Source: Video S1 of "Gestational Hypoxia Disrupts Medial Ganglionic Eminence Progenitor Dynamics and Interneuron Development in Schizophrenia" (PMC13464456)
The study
The authors make induced pluripotent stem cells from adolescents with first-episode schizophrenia (FES) and healthy controls (HC), grow them into spheroids of the MGE lineage, which produces cortical inhibitory interneurons, and compare their development and function. A separate part uses mice.

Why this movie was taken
It is one of the functional tests of the spheroids. Spheroids were infected at 18 weeks with AAV-hSyn-GCaMP6s, a neuronal calcium sensor (green, brighter when calcium rises), and imaged 20 days later on a widefield microscope at 4× magnification. No stimulus is described; the frames are labelled "Spontaneous Activity". Top panel: one HC spheroid; bottom panel: one FES spheroid. Each panel has its own clock, apparently in seconds: about 5.3 to 50.6 (HC) and 7.6 to 54.7 (FES), so the two are not synchronised. The methods give 200 s recordings of 1000 frames, but also 28 Hz, which does not agree. The scale bar labels are cut off; the scale is not known.

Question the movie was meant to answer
What spontaneous calcium activity does each spheroid show, and does it differ between HC and FES?

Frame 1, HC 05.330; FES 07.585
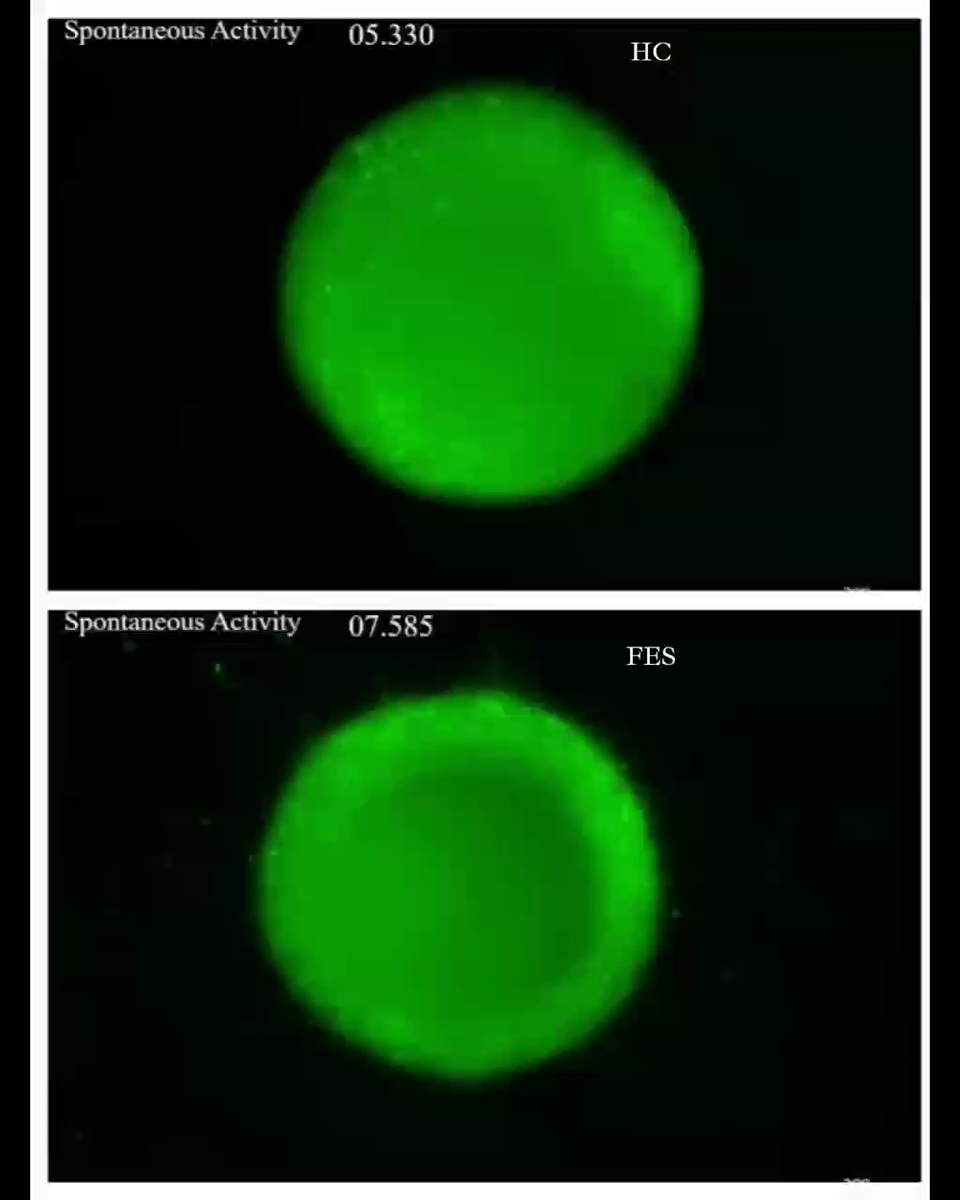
Each spheroid is a ball of human MGE-lineage tissue, which by this age should hold many young GABAergic interneurons among residual progenitors and probably some glia. When such a neuron fires, voltage-gated calcium channels open, calcium enters, and GCaMP6s brightens within a few hundred milliseconds, then fades over a second or more as pumps and buffers clear the ion. The synapsin promoter largely restricts the sensor to neurons. With no stimulus described, any flashes would come from intrinsic excitability or from synapses within the tissue. In immature neurons, GABA can depolarise rather than inhibit, because intracellular chloride is still high, so even an interneuron-rich network might excite itself. The recording asks whether control and patient neurons differ in how often, how strongly and how synchronously they do this.

Both spheroids carry sensor and glow throughout. The HC spheroid is fairly even, with brighter patches near its margin and a few cell-like points; the FES spheroid has a bright rim around a dimmer interior. That rim probably reflects viral access, living neurons concentrated near the surface, or tissue thickness, blurred together by widefield imaging. One frame cannot separate resting fluorescence from a calcium rise, so neither spheroid can yet be called more active.

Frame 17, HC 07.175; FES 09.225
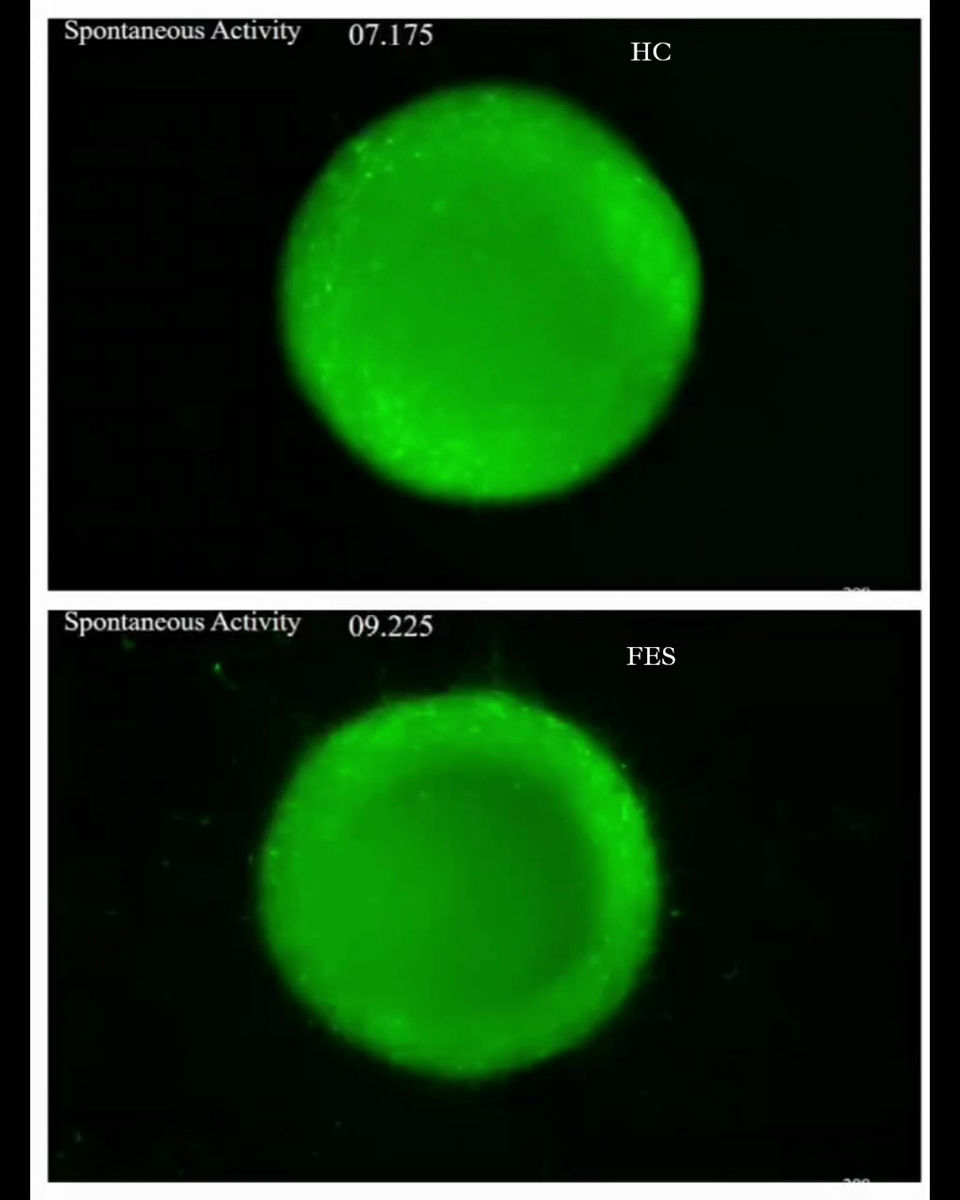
The HC neurons probably begin a modest shared calcium rise. Between about 06.15 and 06.56 on the HC clock, GCaMP6s brightens all the way round the spheroid, and by 07.175 it has gained roughly 12-18% along the margin but only about 5% in the centre. A rise within about 0.4 s that then holds fits many neurons firing brief bursts close together, since this sensor decays slowly. Near-simultaneous onset in separate regions would suggest coupling, perhaps through synapses or gap junctions, but out-of-focus light from a local source could also spread the signal.

The FES neurons show no comparable rise; their rim stays level, so this interval looks quiet for them. Fine processes become clearer outside the FES spheroid, probably neurites carrying the sensor. Cell-like points sharpen in both spheroids, but the image itself is gaining detail, so new points alone are not evidence of firing. Whether the HC signal falls and returns will test the burst interpretation.

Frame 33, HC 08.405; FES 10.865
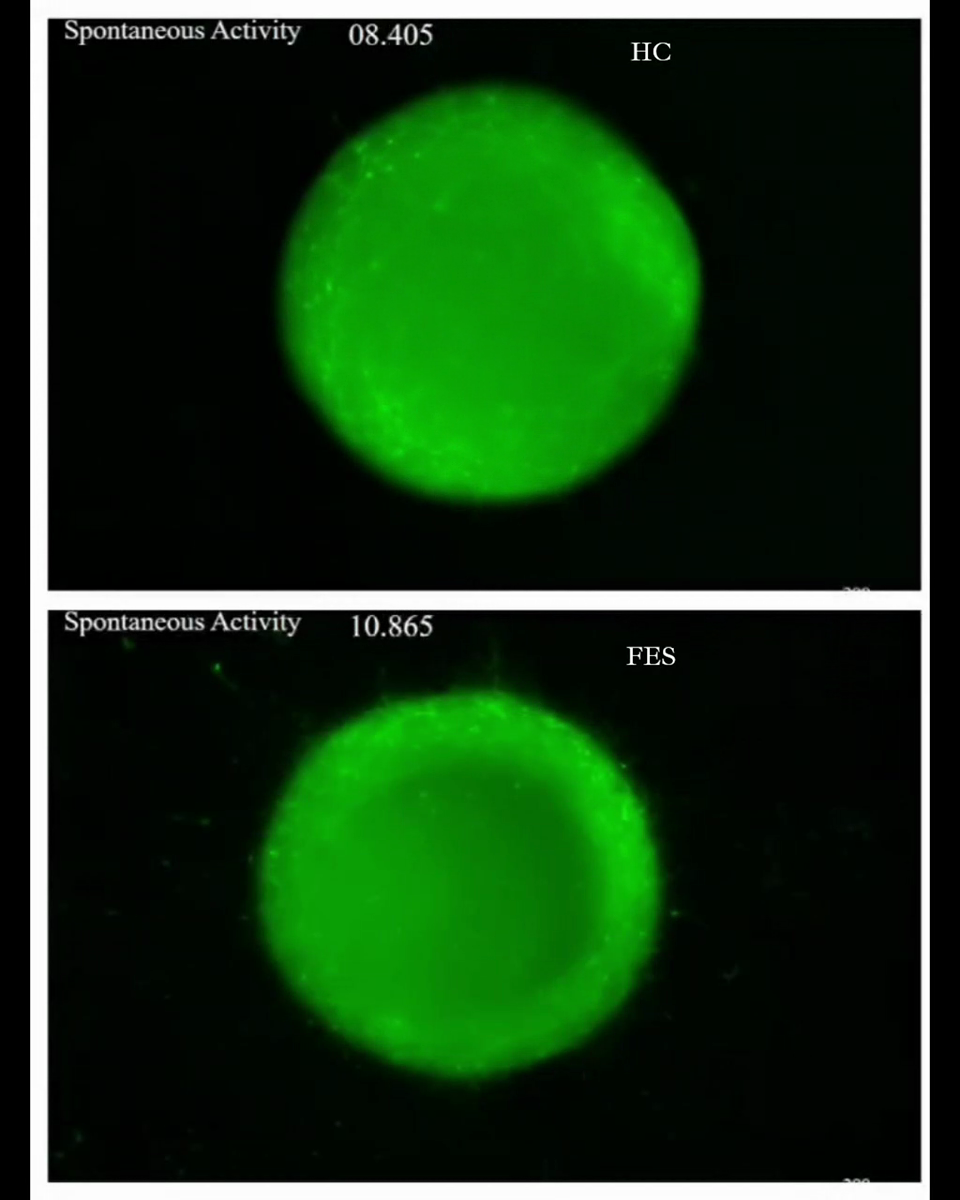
The HC neurons are probably clearing the calcium from the shared rise. GCaMP6s holds until about 07.38 on the HC clock and then fades gradually over the next second, all round the margin, while the centre changes little. A fast rise followed by a slower fall supports the burst interpretation: once firing stops, calcium channels close, and pumps and exchangers expel calcium or return it to the endoplasmic reticulum. The sensor's own slow release of calcium stretches the decay. Bleaching or a lamp change should dim the tissue more evenly, though one small event does not exclude them.

Several cell-like points near the HC margin dim together with the tissue around them yet still stand out above it. They may be neurons with much sensor or high resting calcium, seen through a shared glow from cells and neurites out of focus.

The FES neurons remain quiet at this resolution: rim, interior and outlying processes hold nearly steady for about 1.6 s. That is too short to establish lower activity, since bursts could be infrequent, or too small or scattered to show.

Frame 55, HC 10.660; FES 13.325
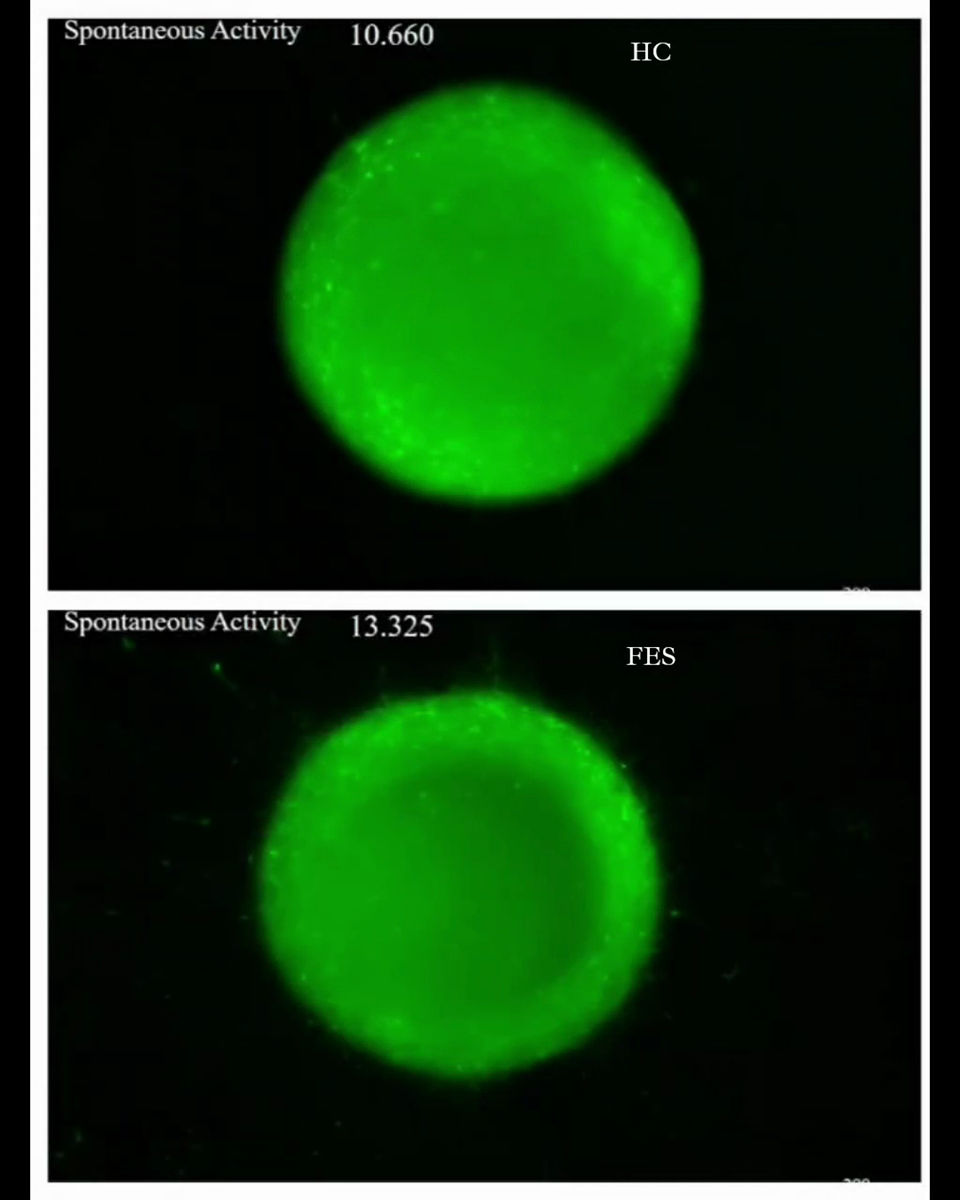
The HC neurons probably fire a second shared burst. GCaMP6s keeps sinking until about 09.43, rises by 10.045 and is still at its peak at 10.66. As in the first event the whole margin brightens, by about 13-19%, with a rise of only about 5% in the centre. This return strengthens the burst interpretation, because bleaching cannot reverse. A lamp change is also unlikely: stretches of margin that start no brighter than the centre gain nearly three times as much, whereas a lamp would raise equally bright tissue equally.

The onsets lie about 3.4 s apart, though two events do not make a rhythm. In other immature networks, each burst leaves synapses depleted and calcium-activated potassium channels open, and the next starts once excitability recovers; something similar may set the pause here. Whether GABA or residual glutamatergic input recruits these cells cannot be seen.

The FES neurons still show no shared rise. They have now been quiet for about 5.7 s, longer than the HC gap, but rarer or more scattered firing could still be missed.

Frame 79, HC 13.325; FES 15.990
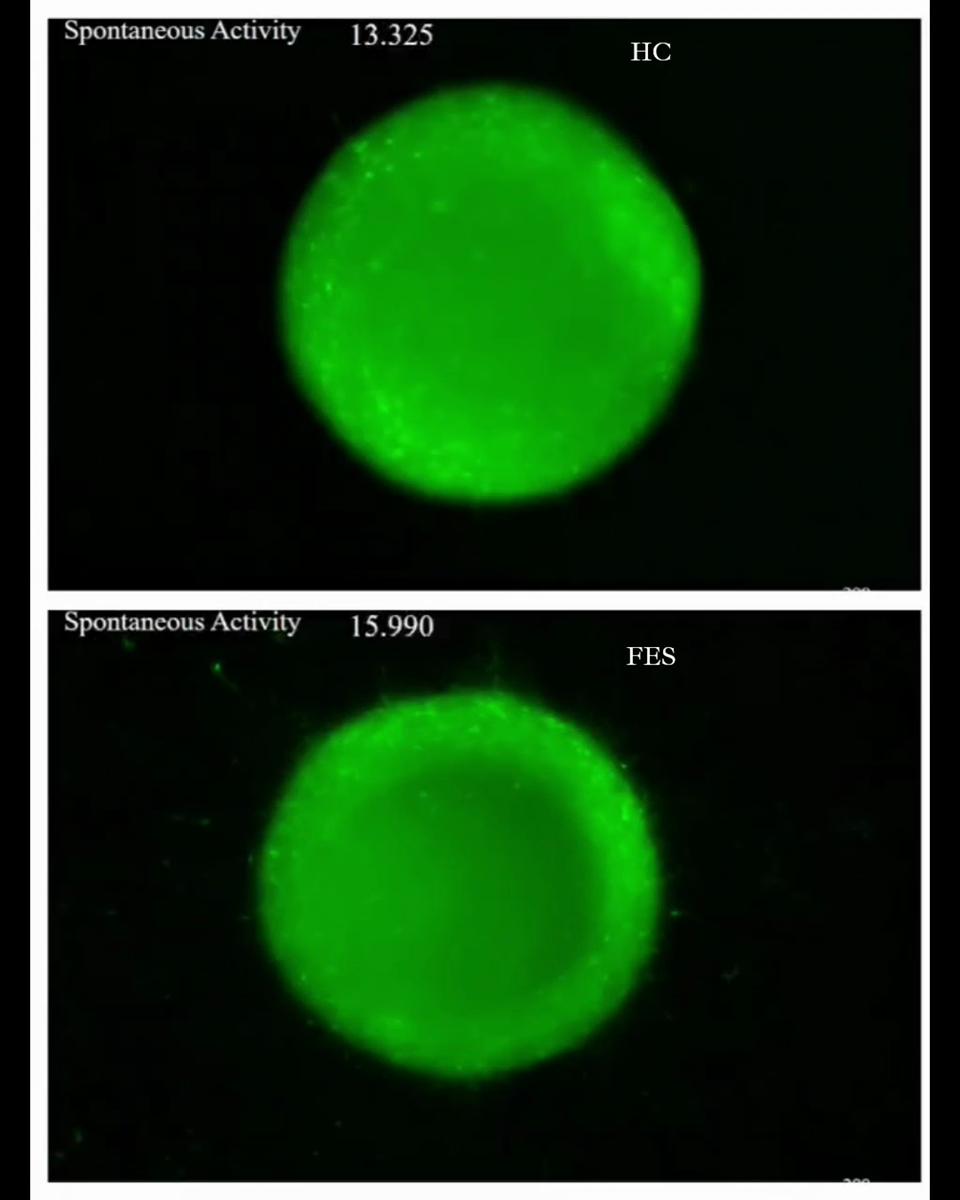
The HC neurons clear the second calcium rise and then probably fire a third shared burst. GCaMP6s sinks over about 1.5 s to a low near 12.1-12.5, jumps again by 12.915 round the whole margin, and is at its peak at 13.325. The three onsets are now about 3 s apart, suggesting a slow network rhythm. A recovery process lasting seconds, such as synaptic refilling or closing of calcium-activated potassium channels, could set that pace, though pacemaker-like cells could too.

This rise is smaller than the first two, about 7-11% along the margin, mainly because it starts while calcium is still elevated from the burst before: the low is higher, and the peak only slightly lower. The tissue can therefore fire again before the earlier calcium has been fully removed.

The FES neurons still show no shared rise after about 8.4 s, nearly three HC cycles. They lack a visible rhythm at this pace, but sparse firing could be hidden, and this is one spheroid per group.

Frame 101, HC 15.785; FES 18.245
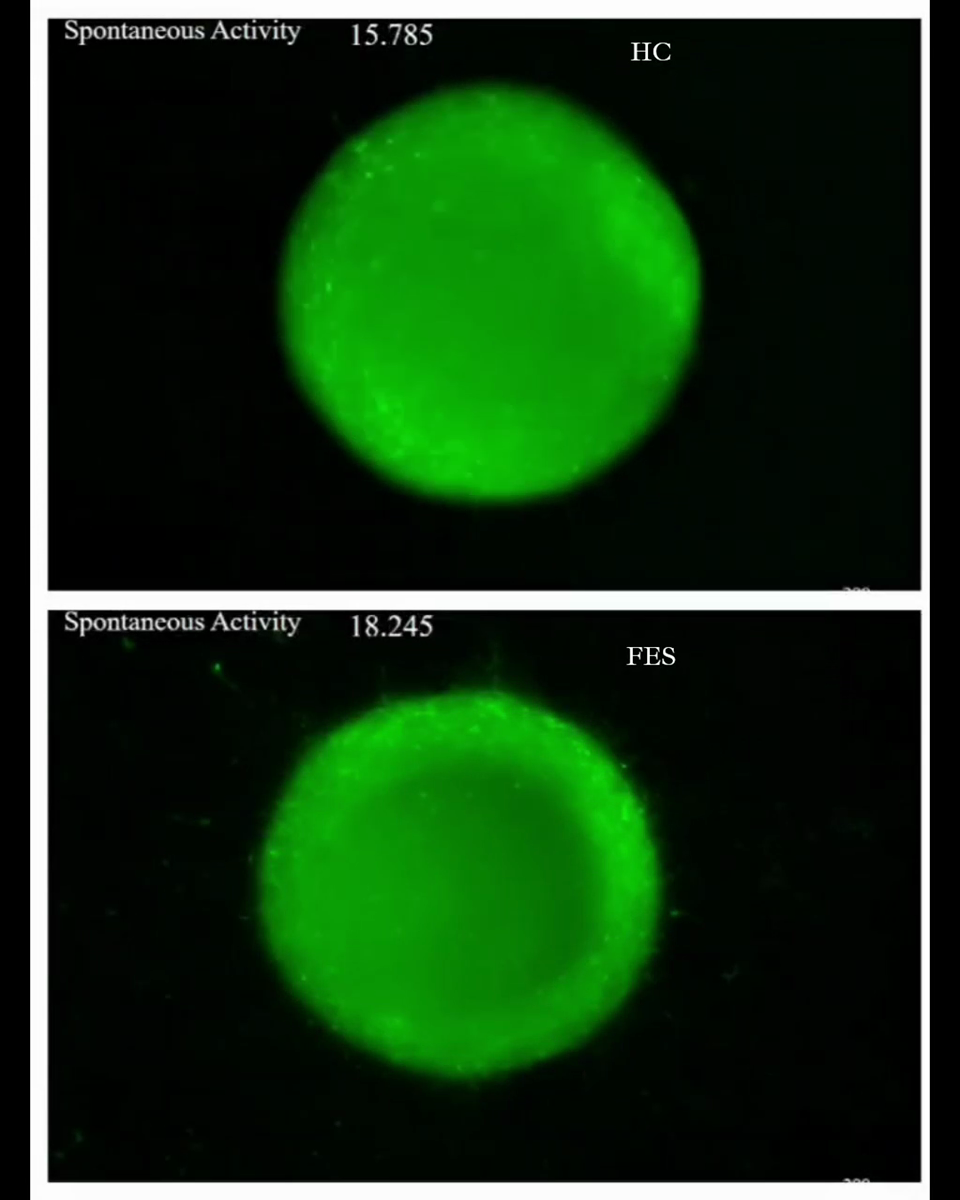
The HC neurons clear the third calcium rise over roughly 1.5 s and then probably fire a fourth shared burst. GCaMP6s falls to a low around 15.0-15.4 and is clearly up by 15.785, again all round the margin and still climbing. The last three onsets are about 3 s apart, so a regular slow rhythm is now better supported. Such even spacing fits a stereotyped recovery after each burst, or pacemaker-like cells recruiting the rest; the movie cannot separate these without a drug or synaptic block. The cell-like points on the upper flank brighten too, but by about as much as the tissue around them, so they add little contrast of their own. Much of the signal therefore probably comes from neurites and out-of-focus cells rather than the few resolved points.

The FES neurons show no shared rise after about 10.7 s of clock time, while rim, interior and outlying processes stay steady. They may lack the coupling or excitability to synchronise, or fire too sparsely to register.

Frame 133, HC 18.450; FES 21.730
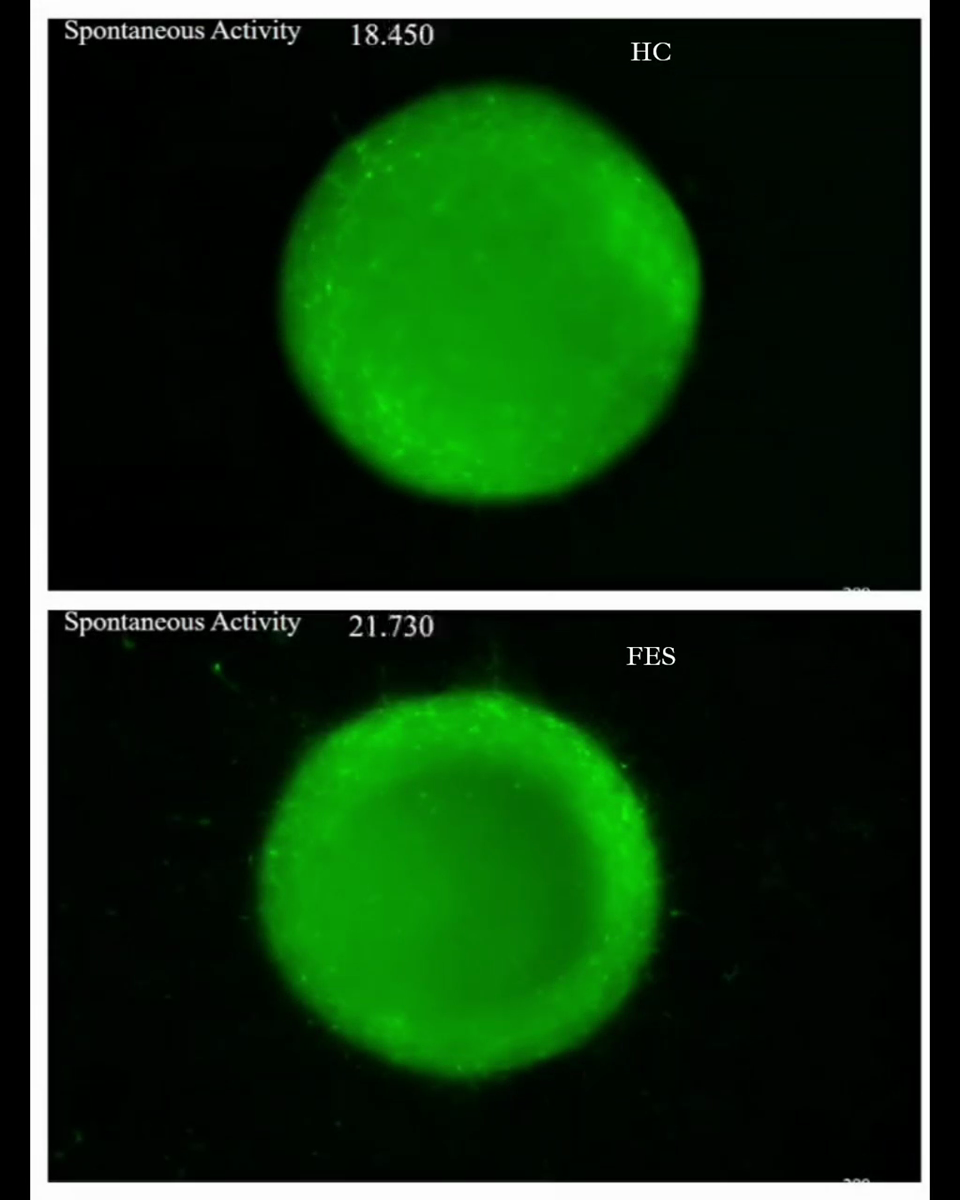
The HC neurons complete their fourth shared burst and spend the rest of the interval clearing calcium. GCaMP6s climbs a little further, stays high until about 16.8 on the HC clock, then sinks for the rest of the interval all round the margin and is still edging down at 18.45. This slow fall probably combines calcium extrusion, slow release from the sensor and cells that stop firing at slightly different times. Cell-like points on the upper flank dim along with the diffuse glow while still standing out above it, which again suggests that much of their change is shared light. No fifth burst has begun about 2.7 s after the last onset, so if the 3 s rhythm is real, one is nearly due. A long delay would weaken the idea of a fixed recovery time or pacemaker.

The FES neurons show no shared rise over another 3.5 s, longer than one HC cycle. Their total of about 14 s without one makes a matching rhythm at visible amplitude unlikely, but cannot exclude rarer or unsynchronised firing.

